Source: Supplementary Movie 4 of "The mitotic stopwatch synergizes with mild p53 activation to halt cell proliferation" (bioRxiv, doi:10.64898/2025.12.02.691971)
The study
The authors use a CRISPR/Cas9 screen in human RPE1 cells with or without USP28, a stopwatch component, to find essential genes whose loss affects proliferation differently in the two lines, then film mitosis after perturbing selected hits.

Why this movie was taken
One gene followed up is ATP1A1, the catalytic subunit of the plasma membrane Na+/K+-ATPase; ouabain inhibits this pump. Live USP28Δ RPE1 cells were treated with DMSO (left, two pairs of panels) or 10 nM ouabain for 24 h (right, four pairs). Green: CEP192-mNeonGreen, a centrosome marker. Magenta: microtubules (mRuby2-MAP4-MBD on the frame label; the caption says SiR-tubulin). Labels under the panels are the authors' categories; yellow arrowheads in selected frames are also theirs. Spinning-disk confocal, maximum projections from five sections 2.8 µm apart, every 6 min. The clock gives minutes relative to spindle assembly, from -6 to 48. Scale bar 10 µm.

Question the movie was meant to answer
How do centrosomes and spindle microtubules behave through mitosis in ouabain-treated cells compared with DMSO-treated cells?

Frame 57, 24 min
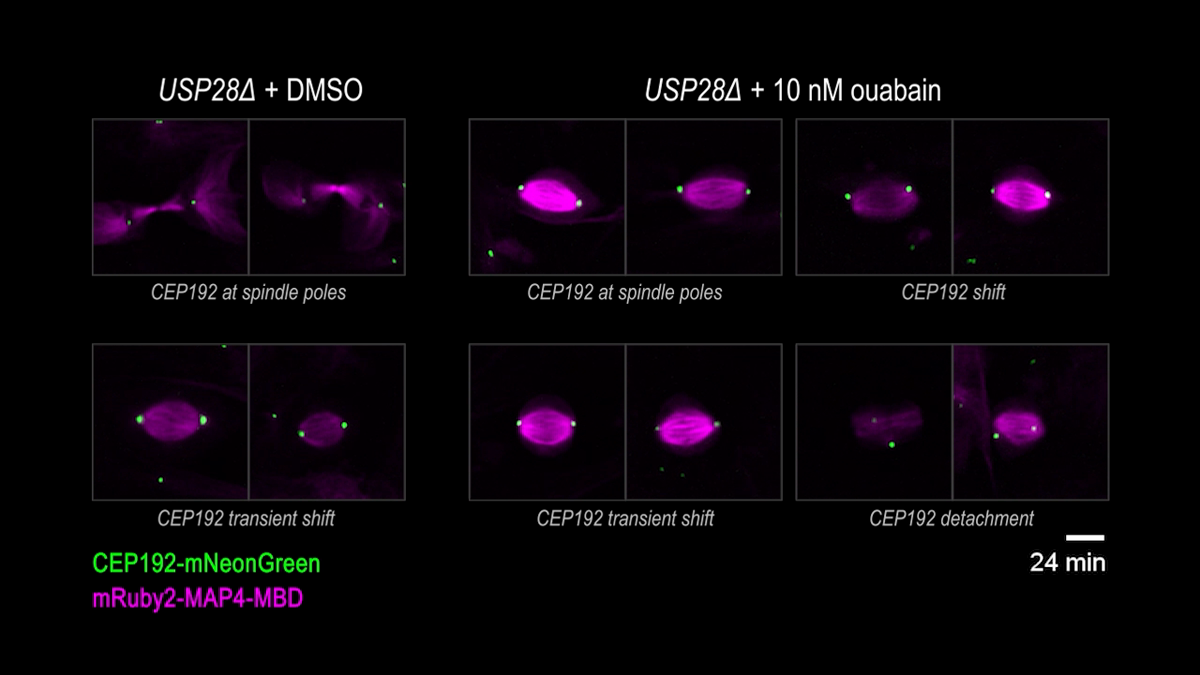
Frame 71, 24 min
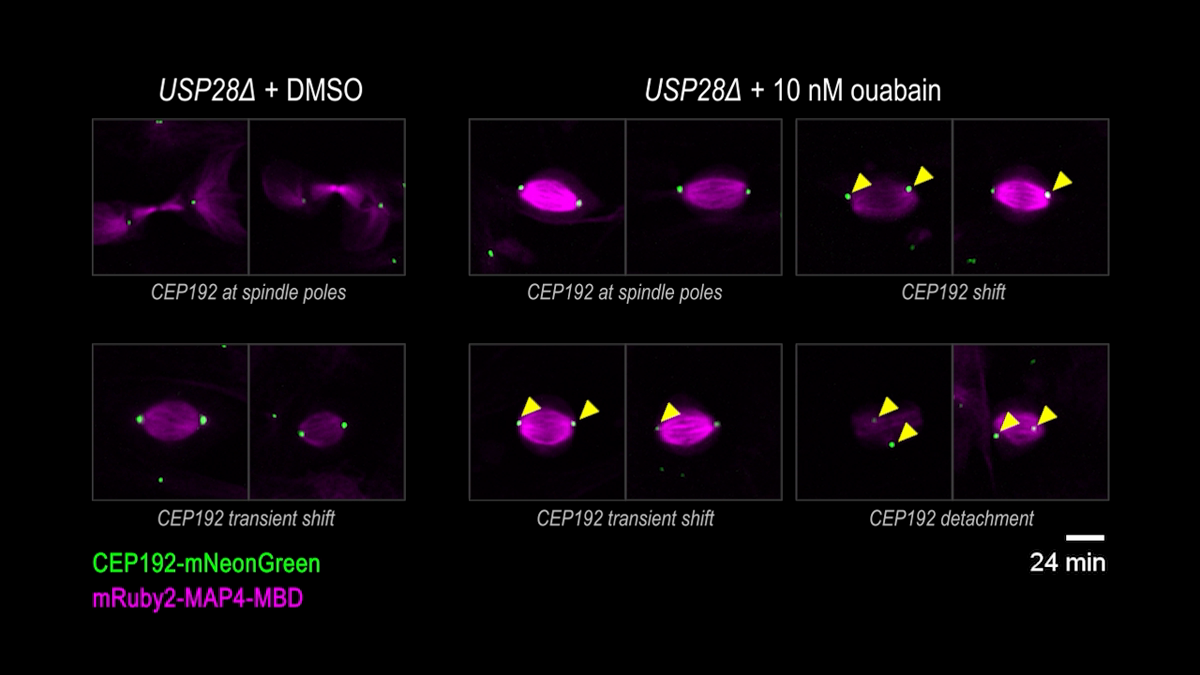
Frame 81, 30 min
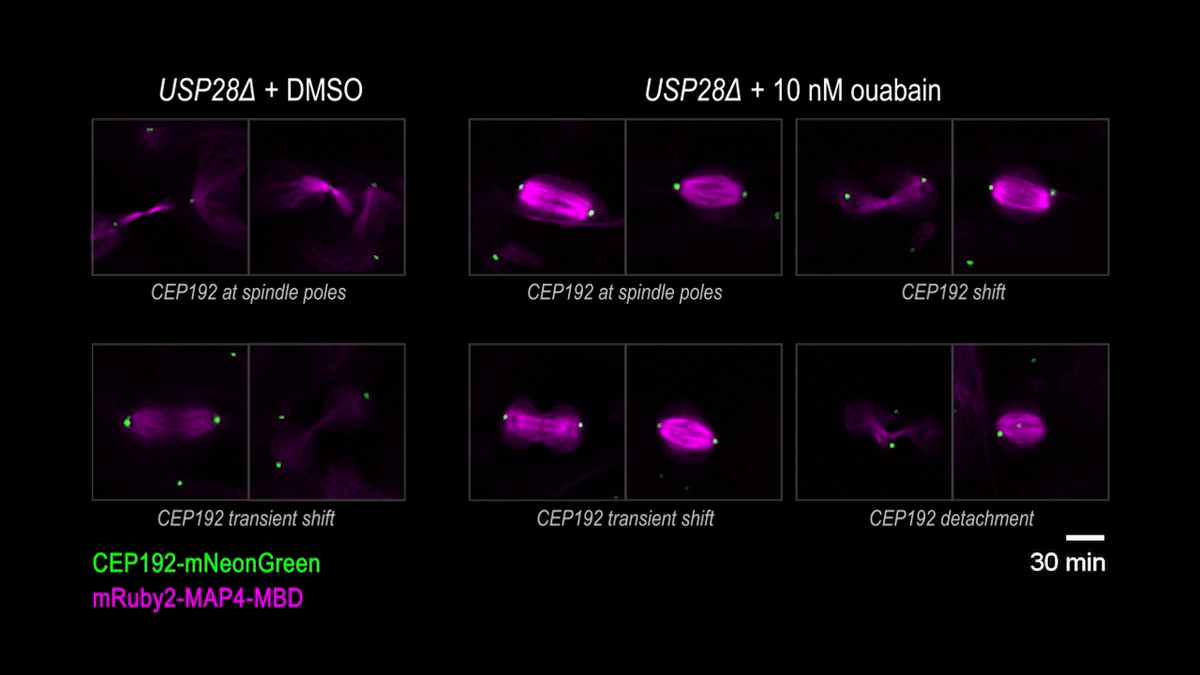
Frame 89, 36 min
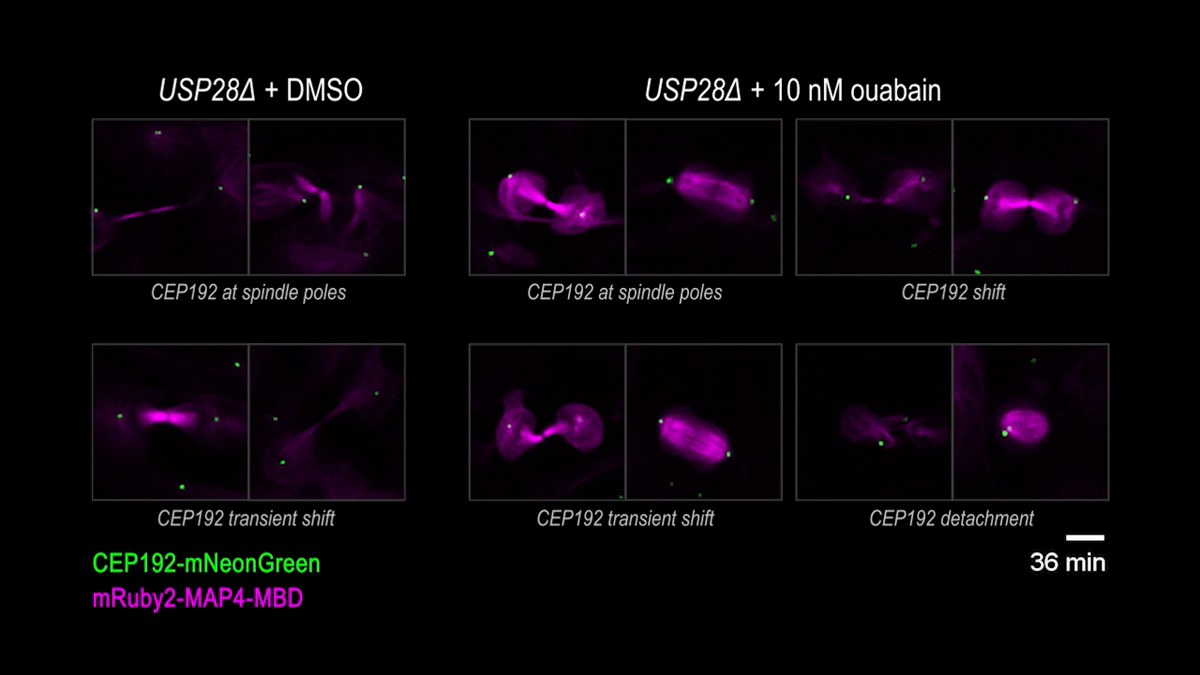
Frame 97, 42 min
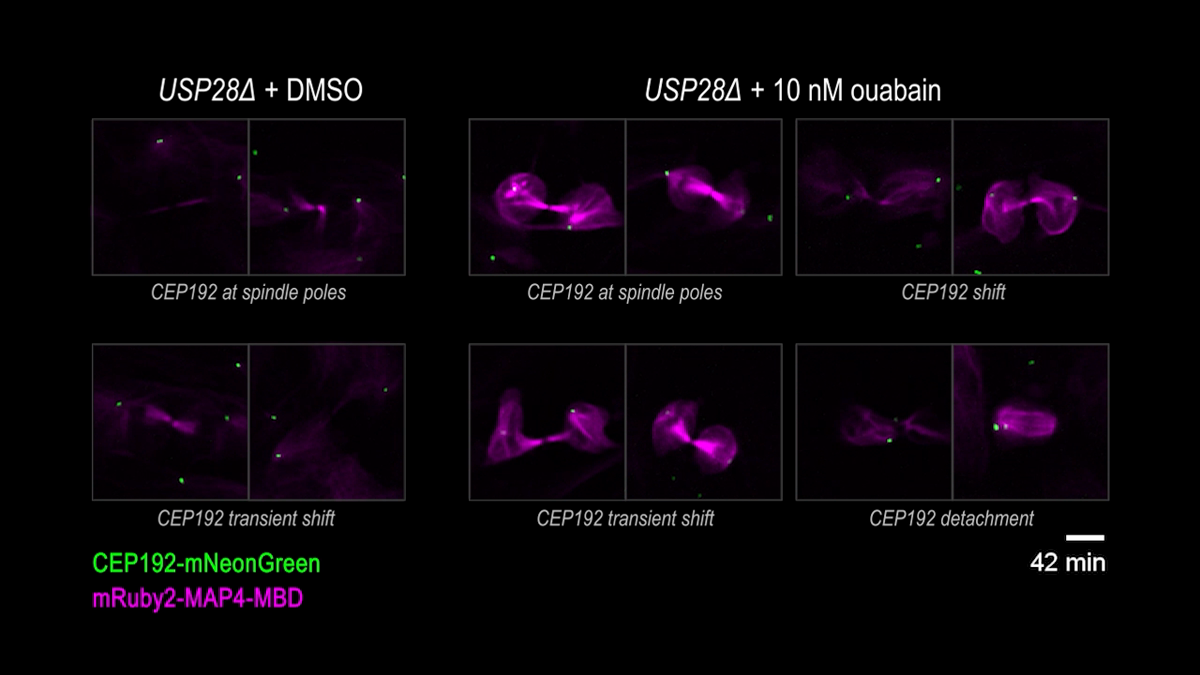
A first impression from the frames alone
Both centrosomes lie beside the midzone, yet the cell still cleaves at the spindle equator. Seen: at 24 min the elongating spindle has one CEP192 focus beside its midzone and the other over one half-spindle. From 30 min both flank the central bundle, and at 48 min they are stacked across the narrow junction. The line joining the centrosomes has therefore turned to lie roughly across the spindle axis. Established: asters and the central spindle both give furrow-positioning cues. Inference: this cell separates the two cues, since the CEP192 foci sit at the division plane while the furrow still follows the midzone. Each centrosome's fate may then depend on which side of the abscission site it falls. It also shows that centrosome axis and spindle axis can uncouple completely without a multipolar spindle.

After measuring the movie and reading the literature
Detached centrosomes sit where the cell divides
In one human cell with its sodium pump inhibited, both centrosomes came off the spindle ends and ended up beside the dividing line, yet the cell still narrowed across the middle of its spindle; the movie does not test what placed that line.

What the claim needs and does not have comes first. To say that a cell separates the furrow cues of its asters from those of its midzone, one needs a furrow marker, evidence on the asters' activity, and 3D positions. The movie has none of these. A per-cell comparison of neck and spindle angles in Movie 3 was also not run.

What is seen is one cell. At spindle assembly the line between the two CEP192 foci is 4° from the spindle axis. It is 16° off at 12 min, 61° at 24 min when the spindle elongates, and between 49° and 80° thereafter. From 30 min the foci lie within about 3 µm of the neck, except one about 6 µm away at 36 min. At 48 min they are 4.5 µm apart, on or just left of it. Against a confident reading, the spindle shortens and rounds by 18 min, as if tilting; the weaker focus dims and recovers; and the search for extra foci missed that known focus at two time points.

The arrangement is rare. Both foci flank the neck in 1 of 2 Movie 4 detachment cells and 0 of 6 in Movie 3. The looser form, at least one focus beside the middle of the spindle, occurs in 6 of 6 Movie 3 detachment cells and in 0 of 7 DMSO cells at anaphase. By eye, 4 of the 6 clearly cleave along the spindle; one is three-armed and one ends bent and turned.

The best reading is that metaphase detachment, which the paper reports, is carried into anaphase. Whether the midzone alone then places the furrow is inference. Lateral foci in about 4 of 6 Movie 3 cells hold microtubule stalks, and 2 of 6 form a three-armed array. In the target cell the bundle kinks toward the lower focus at 30 min. The asters may be contributing.

The paper counts detachment in Fig. 3d and Extended Data Fig. 2, both opened. I found no result on cleavage position or inheritance in the passages searched. Detached centrosomes entering one daughter are known in fly asp mutants, and abnormal segregation in CEP215-HSET-deficient chicken cells. The nearest paper, on asp spermatocytes, found the opposite rule: cleavage follows the aster axis, not the spindle.

That contrast is all that remains new, and rests on one cell with partial support. Thin-section imaging of anillin and EB3 in many detached cells would test it. As it stands, this is a confirmed, mostly ordinary consequence of centrosome detachment.

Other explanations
1. Misleading projection: foci above or below the cell, or in different daughters. For: brightness changes, shrinking separation, possible spindle tilt. Against: both traceable from the poles at 0 min, with the gaps stated. About 0.12.
2. Normal late motion of centrioles toward the bridge (PMC2893098); a DMSO cell also brings a focus near its bridge late. May contribute at 42-48 min, cannot explain 18-30 min. About 0.05 as the whole explanation.
3. Foci of an overlying cell. Against: continuity from 0 min. About 0.03.
4. Equatorial asters help place or deform the neck. For: kinked bundle in the target, stalks in about 4 of 6 and three arms in 2 of 6 Movie 3 cells. Against: 4 of 6 clearly cleave across the spindle. About 0.35, not excluded; compatible with the best explanation.
5. Display artefact or noise: focus peaks 61-255 against a red-channel panel background near 3, few green specks. Negligible.

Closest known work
Nearest: PMC317275 (opened at passages), Drosophila asp spermatocytes with detached asters and an anastral spindle at any angle up to 90° to them. Same: aster axis and spindle axis uncouple without a multipolar spindle. Differs: there (n = 10 cells) cleavage is 90±10° to the aster axis and ignores the spindle; in this cell (n = 1) the neck is across the spindle and roughly along the centrosome line. What is left as new: that contrast, in human cells, untested.

PMC10047693 (opened at passages): review; in asp mutants detached centrosomes move randomly and one daughter can inherit both.
PMC4802056 (opened at passages): CEP215-HSET disruption in DT40 gives complete detachment and abnormal centrosome segregation.
PMC2893098 (opened at passages): normal centriole motion toward the bridge, only occasional and cell-line dependent.
PMC5560699 (opened at passages): 100 nM ouabain separates nucleus and centrosome in RPE cells; not mitosis.
PMC9289712 (opened at passages): passages found not informative.
PMC11296703 (abstract opening in search only): bipolar division without centrosomes depends on a checkpoint delay.

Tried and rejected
Not run: neck angle against spindle and centrosome-line angle for each Movie 3 cell (call budget used), so the 4 of 6 is by eye. Not possible: furrow marker, aster activity, 3D positions, fate after 48 min.
Automatic axis positions fail for late DMSO cells, where the object becomes the bridge or neighbours, and are doubtful for iKO 1 at 40-56 min; DMSO was judged by eye. Ouabain cell 1 has a third focus, apparently a neighbour's. Assigning target foci to daughters failed: too near the neck. Loss of CEP192 at mitotic exit does not explain the dim focus, which brightens at 48 min. Searches for displaced asters, furrow cues and centrosome detachment found no human match, open subset only.

